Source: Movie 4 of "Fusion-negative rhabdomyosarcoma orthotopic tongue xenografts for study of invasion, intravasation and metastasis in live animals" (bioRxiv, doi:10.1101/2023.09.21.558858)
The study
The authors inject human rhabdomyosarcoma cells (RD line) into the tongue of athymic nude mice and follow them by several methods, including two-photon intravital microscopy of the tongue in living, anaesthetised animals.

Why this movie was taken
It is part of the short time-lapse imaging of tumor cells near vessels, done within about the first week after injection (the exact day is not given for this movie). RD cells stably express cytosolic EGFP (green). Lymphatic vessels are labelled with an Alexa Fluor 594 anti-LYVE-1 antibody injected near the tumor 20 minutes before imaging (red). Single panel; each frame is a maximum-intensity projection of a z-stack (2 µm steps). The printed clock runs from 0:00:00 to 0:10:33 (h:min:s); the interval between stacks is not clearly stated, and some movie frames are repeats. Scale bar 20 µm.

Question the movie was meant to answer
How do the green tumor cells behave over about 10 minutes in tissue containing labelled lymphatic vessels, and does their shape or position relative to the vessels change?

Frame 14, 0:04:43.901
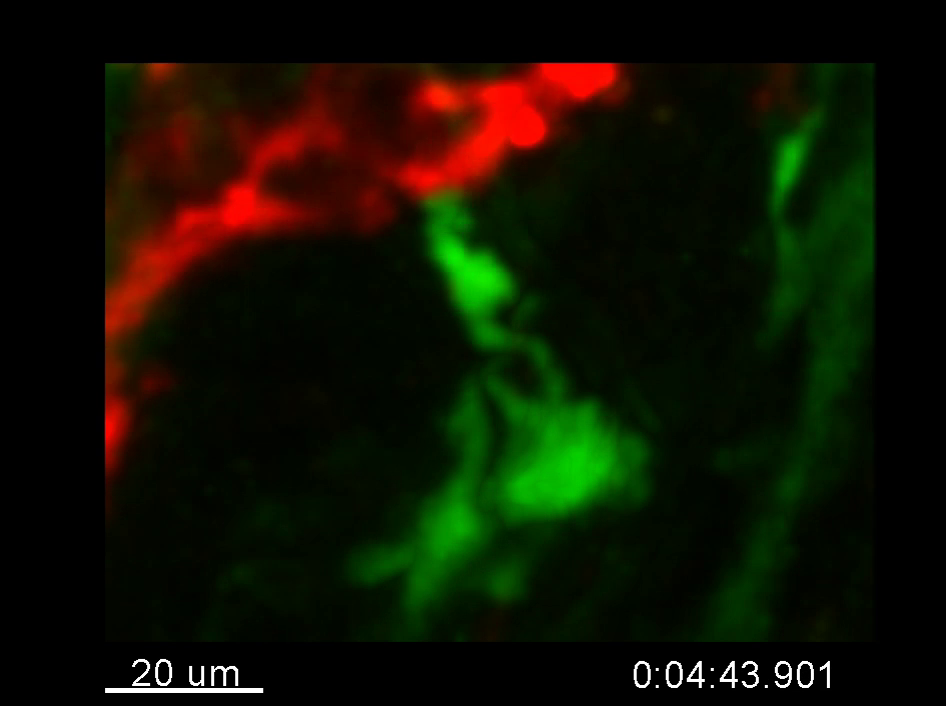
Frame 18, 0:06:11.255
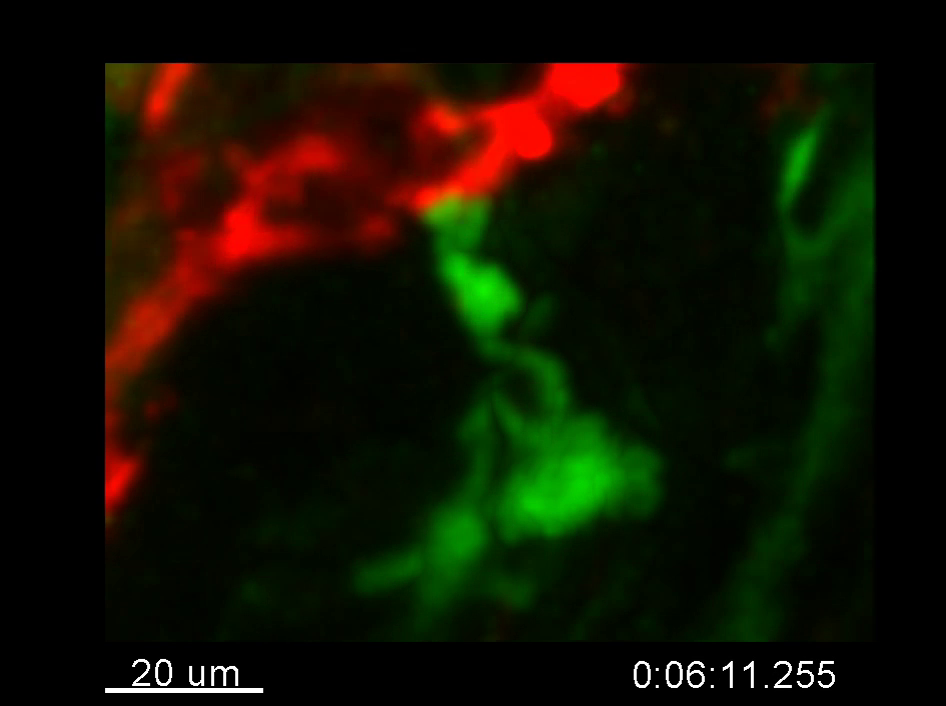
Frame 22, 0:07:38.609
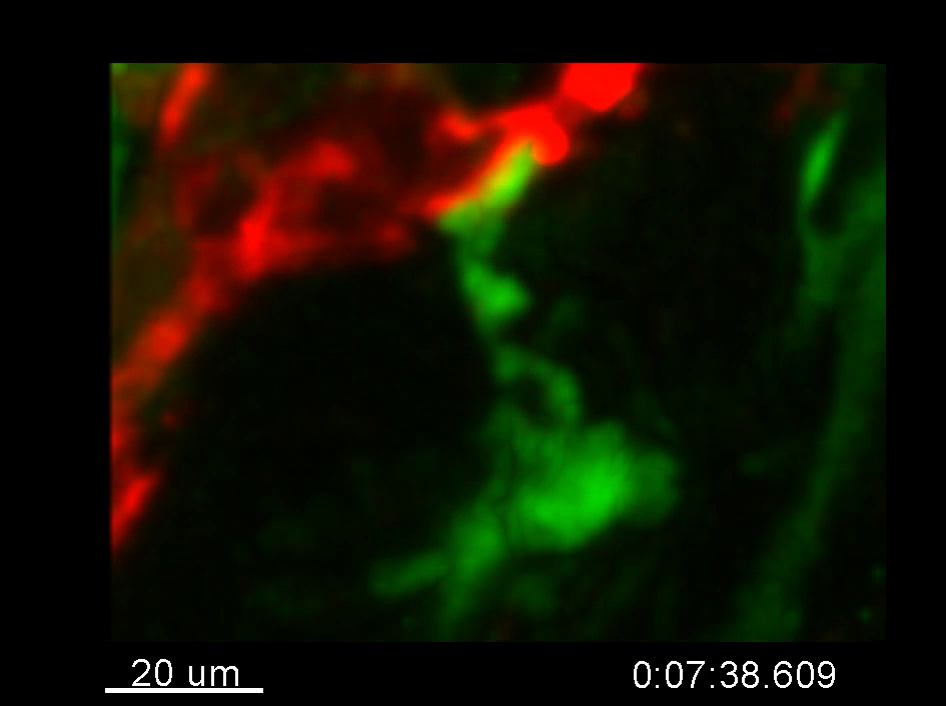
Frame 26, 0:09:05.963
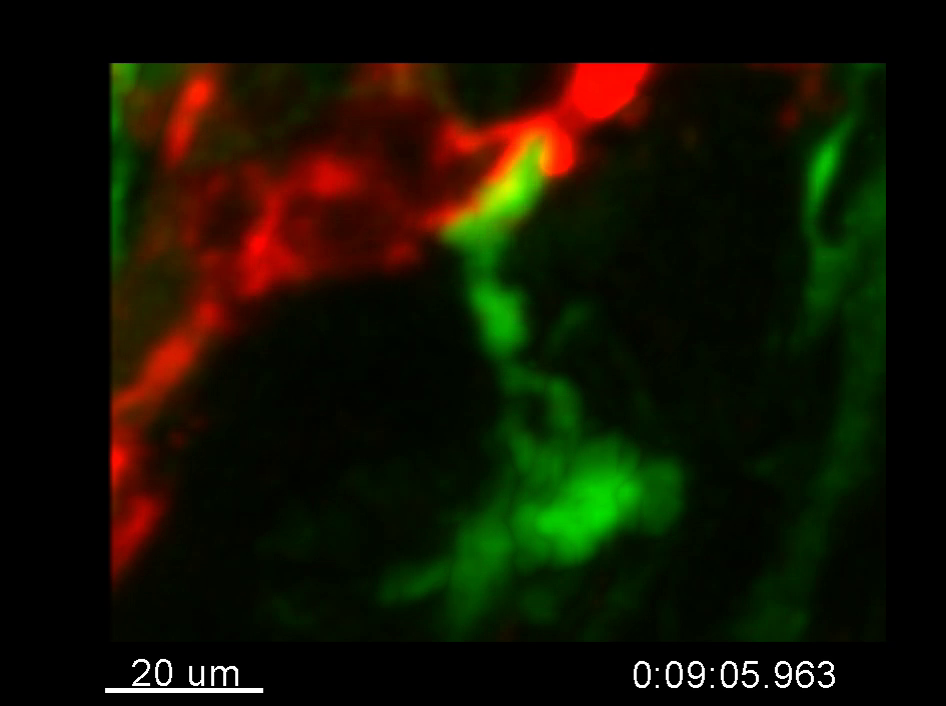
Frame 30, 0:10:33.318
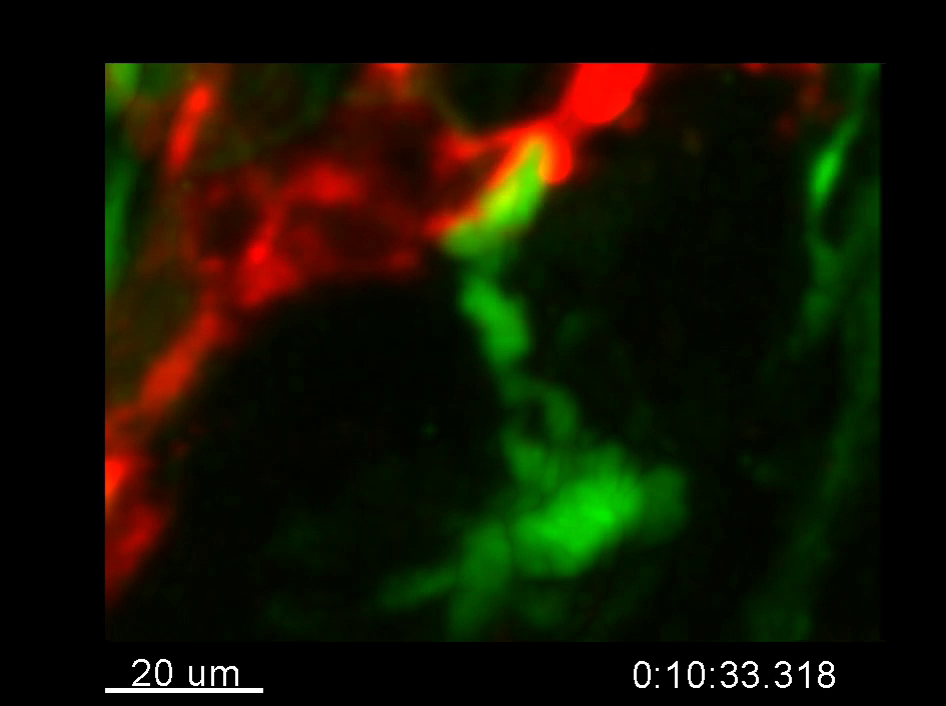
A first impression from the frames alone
The bright lobe may be a second tumor cell, or part of one already in the vessel, rather than the tip of the approaching process. Seen: the lobe is brighter than the pad and waist that seem to feed it, meets the pad at an abrupt edge, and gains EGFP by frame 26 without a matching loss from the head. It appears nearly full length between two shown stacks. Inference: an independent cell could lie along the wall, or crawl or be carried inside the lumen, and touch the process only in projection. That would turn one cell's exploration into an encounter between two cells. A thick lobe fed through a thin slanting stalk remains possible.

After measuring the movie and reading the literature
Bright lobe is probably the same cell's front
In one filmed event, a bright green lobe appears on a lymphatic vessel just as the swelling behind it loses about 45% of its signal, which favours one tumor cell shifting forward over a second cell, but flat projections cannot settle it.

First, the limit. This is one event in one movie of eight projected stacks, and the tests that would decide it, adjacent slices, photobleaching or nuclear labels, cannot be run.

A green rhabdomyosarcoma process approaches a lymphatic vessel and a bright lobe then appears along the red wall. The first reader asked whether the lobe is a second cell, partly because it gains EGFP without a matching loss from the swelling ("head") behind the contact.

The contrast is real: lobe peak 238-254, pad 153-181, waist 87-94. So is the suddenness: in one step the lobe reaches 15.0 of its final 17.7 µm, and the tip moves 10.2 µm after steps of 2-4 µm.

The signal argument is weaker than stated. It holds from frame 22 to 26. But the lobe appeared between 18 and 22, when the head lost 45% (719 to 398) and pad plus lobe rose from 303 to 781. That is the largest of the head's seven steps; body, right cell and rear arm change by 6% or less then. Against this, the loss covers only part of the gain, the head regains 24% at the end, and the rear arm lost up to 31% in an earlier step without any lobe. After frame 22 an unattached cell brightens too, so depth change contributes. Projection sums are not mass.

The edge between pad and lobe is a step in brightness, not a gap: the connecting signal is 146-174, and 87-94 through the waist to the head, over a background of 8-9. A control shows what this is worth. The same test finds gaps between separated cells, but a neighbouring arm and body of unknown identity also look joined. So a visible gap is excluded; a touching or overlapping cell is not.

The lobe extends from the forked pad formed one stack earlier. Its position held almost no green in frames 1-10 although the red limb there was imaged. I favour one cell front shifting forward (about 65%) over a second cell (about 18%) or depth drift (about 14%). Forward flow and lumen entry are inferred or unknown. Movie 5 is the main warning: a similar body along a blood vessel separates from its stub.

The paper shows this event in Fig. 7H, still attached at 12:03, as cells homing to lymphatics; I found no discussion of one versus two cells. Process-first arrival with the body following is known in culture (PMC8331046). What remains is a caution about counting cells in projections.

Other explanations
1. A second tumor cell, on the wall or in the lumen, touching or overlapping the process, about 18%. For: sudden appearance, brighter than pad, incomplete signal balance, a separate body in Movie 5, no-gap test not decisive for touching cells. Against: head loss timed to the same step, lobe starts at the pad formed one stack earlier, stays attached from 22 to 30 and in the 12:03 panel.
2. Depth drift or tilt brings an already present lobe into the slab, about 14%. For: unequal landmark shifts, new structures entering at top left, right cell brightening after 22, rear-arm losses of 23-31% per step. Against: the red limb at that place was imaged throughout; body, right cell and arm barely change from 18 to 22. Drift probably adds to later gain.
3. Bleed-through, display or codec artefact, about 3%. Against: saturated red away from the process carries green of only 10-14.

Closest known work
Nearest: PMC8331046 (opened, passages). Breast cancer cells in 3D culture send a process to an endothelial network; it expands to take the cell body cytoplasm, and the cell then crawls on or within the network and looks yellow in projection. Same: process first, body after, colour overlap. Differs: in vitro, networks without lumens, hours, true 3D reconstruction. Left as new: nothing firm; only one similar-looking event at a live lymphatic, already pictured by the source.
PMC7577447 (opened, passages): xenograft tumor cells push a pseudopod-like protrusion into lymphatic endothelium. Differs: fixed tissue, electron microscopy, other cell type.
PMC8423822 (opened, passages): bleb-based migration of confined melanoma cells; a possible mechanism, untested here.
PMC6211653 (search abstract only): megakaryocytes enter marrow sinusoids as large protrusions.
Seven searches gave no report of a two-cell encounter at a lymphatic wall; this is a limited search.

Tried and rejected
Line profiles from pad to lobe dip to 72/121/84; the straight line missed the curved ridge, and a route-independent saddle test finds no dip. Control for that test: it finds a gap for separated cells (body to right cell 10-14 in 8 of 8 stacks; Movie 5 after separation 28-43) but not for the neighbouring arm and body, so it rules out a visible gap and not a touching cell. Null for the head loss: at threshold 45 no body, right-cell or arm step reaches -44% (0 of 21; largest -31%), but at threshold 90 the dim arm exceeds it. Head loss held under thresholds 30/45/80, gamma 0.67-1.5 and waist shifts of 10 rows. The stalk-ring track at frame 22 disagrees with its neighbours and was not used. Movie 5 area sums include a neighbouring cell and were not used.

